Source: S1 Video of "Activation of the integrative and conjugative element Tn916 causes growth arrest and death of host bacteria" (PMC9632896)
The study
Tn916 is a mobile DNA element that sits in the bacterial chromosome and can excise to form a circle and transfer to other cells. The authors ask how its activation affects host cells, in Bacillus subtilis and Enterococcus faecalis.

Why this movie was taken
Tn916 activates in only about 0.1% of cells here, so single cells must be followed. B. subtilis strain ELC1458 carries Tn916-gfp between yufK and yufL; GFP (green) is made only once the element has excised and circularised. Cells were grown with 2.5 μg/ml tetracycline to stimulate excision, then placed on a minimal glucose agarose pad with tetracycline, propidium iodide (red; enters cells with damaged membranes) and DAPI. Single panel, phase contrast with fluorescence overlaid; GFP-negative cells in view serve as comparison. The printed clock runs from 0 to 240 min over 13 frames (the caption says three hours). Scale bar 5 µm.

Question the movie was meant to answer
How does a cell with activated Tn916 behave over time, compared with neighbours in which it is not activated?

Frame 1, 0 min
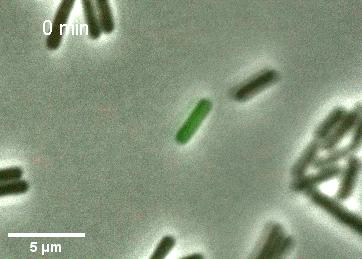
One activated cell sits among B. subtilis siblings that carry the same element but have not visibly activated it. In the uninduced state, Tn916 is copied passively with the chromosome between yufK and yufL. Its tetM gene encodes a protein that frees ribosomes from tetracycline, so all these cells should be able to grow on the drug. From other work, tetracycline also increases transcription through tetM into the downstream regulatory genes. In a rare cell, integrase and excisionase then cut the element out as a circle. Circularisation lets transcription cross the joined ends into the conjugation genes, which encode DNA-processing proteins and a membrane-spanning secretion machine. Here that same switch turns on gfp, so GFP reports a completed excision and probably conjugation-gene expression.

The GFP-positive cell has already excised its element, since GFP has had time to build up and fill the cytoplasm. It is otherwise an ordinary rod about 3 µm long, much like the GFP-negative cell beside it, phase-dark and without evident propidium iodide, so its envelope appears intact. Activation has therefore not visibly harmed it yet. The test is whether it can elongate, divide and keep its membrane sealed as its neighbours grow; one still frame cannot show growth rate.

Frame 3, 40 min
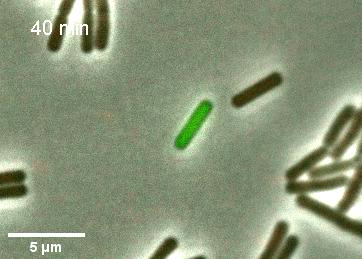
The activated cell is still making protein and has not shrunk, so excision has not stopped its basic physiology. Between 20 and 40 min, when both cells are in clear focus, it lengthens by only about 3%, to 3.8 µm, and its GFP-negative neighbour by a similar 2%. Both also look longer than at 0 min, but blur in that frame makes the gain unreliable. Neither has divided. Such slow elongation in both probably reflects adjustment to the minimal-glucose pad and drug rather than a cost of Tn916.

GFP rises in the activated cell mainly by 20 min and then holds level. Some of that jump is refocusing, but the signal fits continued expression from the circular element, or GFP still maturing from earlier synthesis. If the conjugation genes are expressed along with gfp, their products should be accumulating too, probably including envelope-spanning secretion proteins.

The cell remains a smooth, phase-dark rod without a distinct propidium iodide signal, so its membrane still appears sealed. The faint warm tint shared by the GFP-negative cells is not evidence of death. Any harm from activation is not yet visible.

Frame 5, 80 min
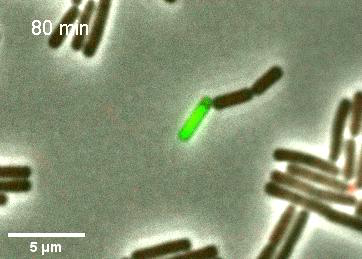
The activated cell has stopped growing while its siblings accelerate, the first visible sign that Tn916 activation may harm its host. By 60 min it is about a tenth shorter and slightly narrower than at 40 min, and it has not recovered or divided by 80 min. Over the same 40 min, its GFP-negative neighbour lengthens by roughly 40% in total and divides into two cells, so the pad and drug permit growth. This supports slow adaptation as the cause of the neighbour's earlier lag.

As growth stops, GFP surges: it jumps between 40 and 60 min and stays near the top of the display range to 80 min. The cell remains as phase-dark as before, so the rise is not explained by a paler cell. Slight shrinkage concentrates GFP a little, but most of the rise probably reflects continued or accelerating expression from the excised element, without growth to dilute it. Conjugation proteins may therefore also be building up.

Shrinkage suggests some loss of turgor, which normally stretches the wall. GFP is weaker at the pole nearest the neighbour; that end stays phase-dark, so an empty gap left by retracting cytoplasm is unlikely, while a septum or dense nucleoid there is possible. GFP is retained and propidium iodide does not fill the cell, so gross rupture is not evident. A small propidium-stained spot appears among the cluster siblings at 80 min, probably debris or a dying cell of unknown GFP history.

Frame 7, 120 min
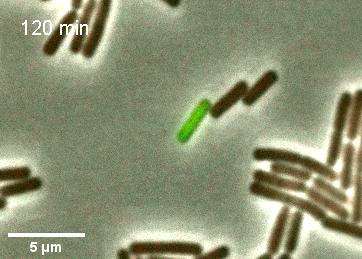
The activated cell remains arrested at about 3.3 µm, neither elongating nor dividing, and its envelope may now be starting to leak. Beside it, the two GFP-negative daughters each lengthen by about 14% and slide from end to end to partly side by side, probably as autolysins cut the wall joining them. In the nearby cluster, long GFP-negative rods push outward, and two now show clear division gaps. Nutrients and tetracycline therefore do not explain the arrest.

GFP in the activated cell falls from its peak and becomes more even along its length. Growth is not diluting this stable protein, so synthesis has probably slowed while GFP bleaches, degrades or slowly leaks. The fading polar contrast argues against a lasting septum there.

At the same time the propidium signal inside the activated cell climbs, nearly doubling between 80 and 120 min, whereas the GFP-negative daughters show no such rise. It climbs as GFP falls, so it is not GFP spilling into that channel. A little dye is probably entering through a partly permeable membrane. The cell stays phase-dark and keeps much of its GFP, so it has not lysed; this is growth arrest with probable early envelope damage rather than demonstrated death. Whether conjugation proteins cause it remains a guess.

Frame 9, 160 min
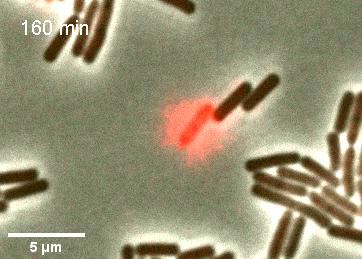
The activated cell dies between 140 and 160 min: its envelope fails and its contents escape, so the arrest was a prelude to death. At 140 min it is still a GFP-filled, phase-dark rod, dimmer than before and with slightly more propidium signal, consistent with slow dye entry. By 160 min no GFP above background is left and propidium stains the cell strongly. GFP disappears too abruptly for bleaching alone, so most has probably leaked out.

The cell also loses much of its phase darkness in the same step, as expected when soluble cytoplasm drains away. An irregular propidium-stained cloud, about 5 µm across, now surrounds it. The cloud is probably chromosomal DNA spilling out and binding dye, though glare may add to it. A paler rod outline persists, suggesting that the wall broke locally rather than dissolved. Conjugation proteins or misregulated autolysins could have caused the breach; the movie cannot distinguish them.

The GFP-negative daughter next to it stays fully phase-dark and is not filled by propidium, lengthens slightly and slides farther alongside its sister, while cluster siblings divide. The damage therefore stays confined to the activated cell here.

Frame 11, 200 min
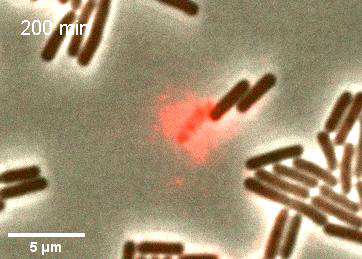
The activated cell is now an emptying ghost whose wall still marks the rod. By 180 min it is paler and patchier in phase contrast, and by 200 min only a thin row of faint dark beads remains. Dense cytoplasm has therefore continued to drain or break down, with the last of it, perhaps including condensed DNA, left in clumps. The propidium signal is too strong in both rod and cloud to tell whether DNA is still leaving the cell. GFP does not return, and neither does growth.

The cloud stays beside the cell for 40 min with nearly the same area and an irregular, lobed edge, so it behaves like real extruded material. Small molecules would have diffused away quickly, whereas long chromosomal DNA, tangled and perhaps still anchored in the broken cell, would linger between pad and coverslip. A small separate propidium-stained speck appears about 3 µm from the ghost at 200 min, possibly a detached piece of this DNA or unrelated debris.

The GFP-negative daughters stay phase-dark and are not filled by propidium, even the one touching the debris, so released contents are not visibly killing them. They lengthen by only 4–5% over this interval, slower than earlier, perhaps because crowding, nutrients or oxygen now limit growth. Slow growth with an intact envelope still separates them from the activated cell.

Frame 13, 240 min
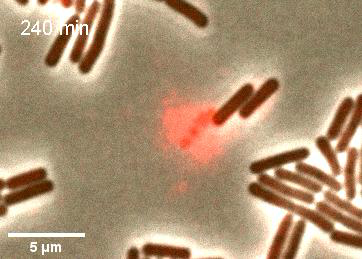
The activated cell stays dead: its phase density does not recover, and neither GFP nor growth returns. Its remnant is still a thin, beaded ghost within the propidium-stained cloud, which keeps nearly the same extent and shape. Cloud material that stays put for 80 min is probably long, tangled chromosomal DNA. The small stained speck nearby also stays where it was.

The GFP-negative daughters lengthen by only about 3% and do not divide, so their growth has nearly stopped, probably because nutrients, oxygen or pad conditions now limit it. They remain phase-dark with smooth outlines; the slightly warmer tint they share with all cells and with the empty pad does not resemble propidium filling a dead cell. A propidium-bright object at the edge of the group opposite the cluster has mostly drifted into view, so its GFP history is unknown.

Overall, the activated cell arrested, then lysed without dividing, while its tracked neighbours grew and stayed intact. This one cell links activation with death but does not identify the responsible Tn916 gene.

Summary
Tn916 normally rides passively in the chromosome, and its tetM protects host ribosomes from tetracycline. In rare cells the element excises as a circle, letting transcription reach the conjugation genes and, here, gfp. The activated cell had already switched at 0 min. Up to 40 min it elongated slowly, like its GFP-negative neighbour. By 60 min it had shortened by about a tenth and stopped growing while GFP surged; the neighbour elongated and divided by 80 min. From 80 to 140 min the arrested cell stayed a phase-dark rod, but its GFP declined and a weak propidium iodide signal crept up, probably slow dye entry. Between 140 and 160 min its envelope failed: GFP vanished, phase density dropped, propidium stained the cell strongly, and a stained cloud, probably released chromosomal DNA, surrounded it. By 200 min only a thin, beaded ghost was left, and it stayed dead to 240 min. The neighbour's daughters remained phase-dark and intact, though their growth slowed late, probably from pad limits.

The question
The activated cell grows briefly, arrests without dividing, then loses its envelope and dies, while neighbours carrying the same unactivated element grow, divide and are not filled by propidium. For this cell the answer is clear: 60 and 80 min show the arrest beside a dividing neighbour, 120 min its persistence with probable early dye entry, and 160 min the lysis, with 200 and 240 min confirming no recovery. For activated cells in general the answer is partial, because only one is followed. Sibling growth on the same pad argues against drug or starvation as a sufficient cause. The movie links activation with death but cannot show which Tn916 product is responsible, or exclude chance damage in this cell.

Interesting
1. Arrest precedes lysis by roughly 80–120 min. Growth inhibition and envelope failure may be separate steps, perhaps with different element genes behind each. The delay is clear here; separate causes are a guess. Many activated cells could be timed in strains lacking individual conjugation genes or carrying an excision-only element.

2. GFP jumps as growth stops, then falls while propidium signal roughly doubles inside the cell before lysis, with no such rise in its neighbours. This could mean that high element expression precedes a slow leak and then rupture. Confidence is moderate for the signals and low for the cause, because light damage to a GFP-filled cell or a change in GFP's own emission could contribute. A membrane-potential dye, faster imaging and a lower light dose would test it.

3. The propidium-stained cloud stays put for 80 min against a living sibling. It is probably DNA, with moderate confidence; DNase treatment or a labelled nucleoid protein would check. If so, lysis might supply DNA, including Tn916, to competent neighbours, which is speculative. Marker transfer with and without DNase, using competence-deficient recipients, would separate this from conjugation.

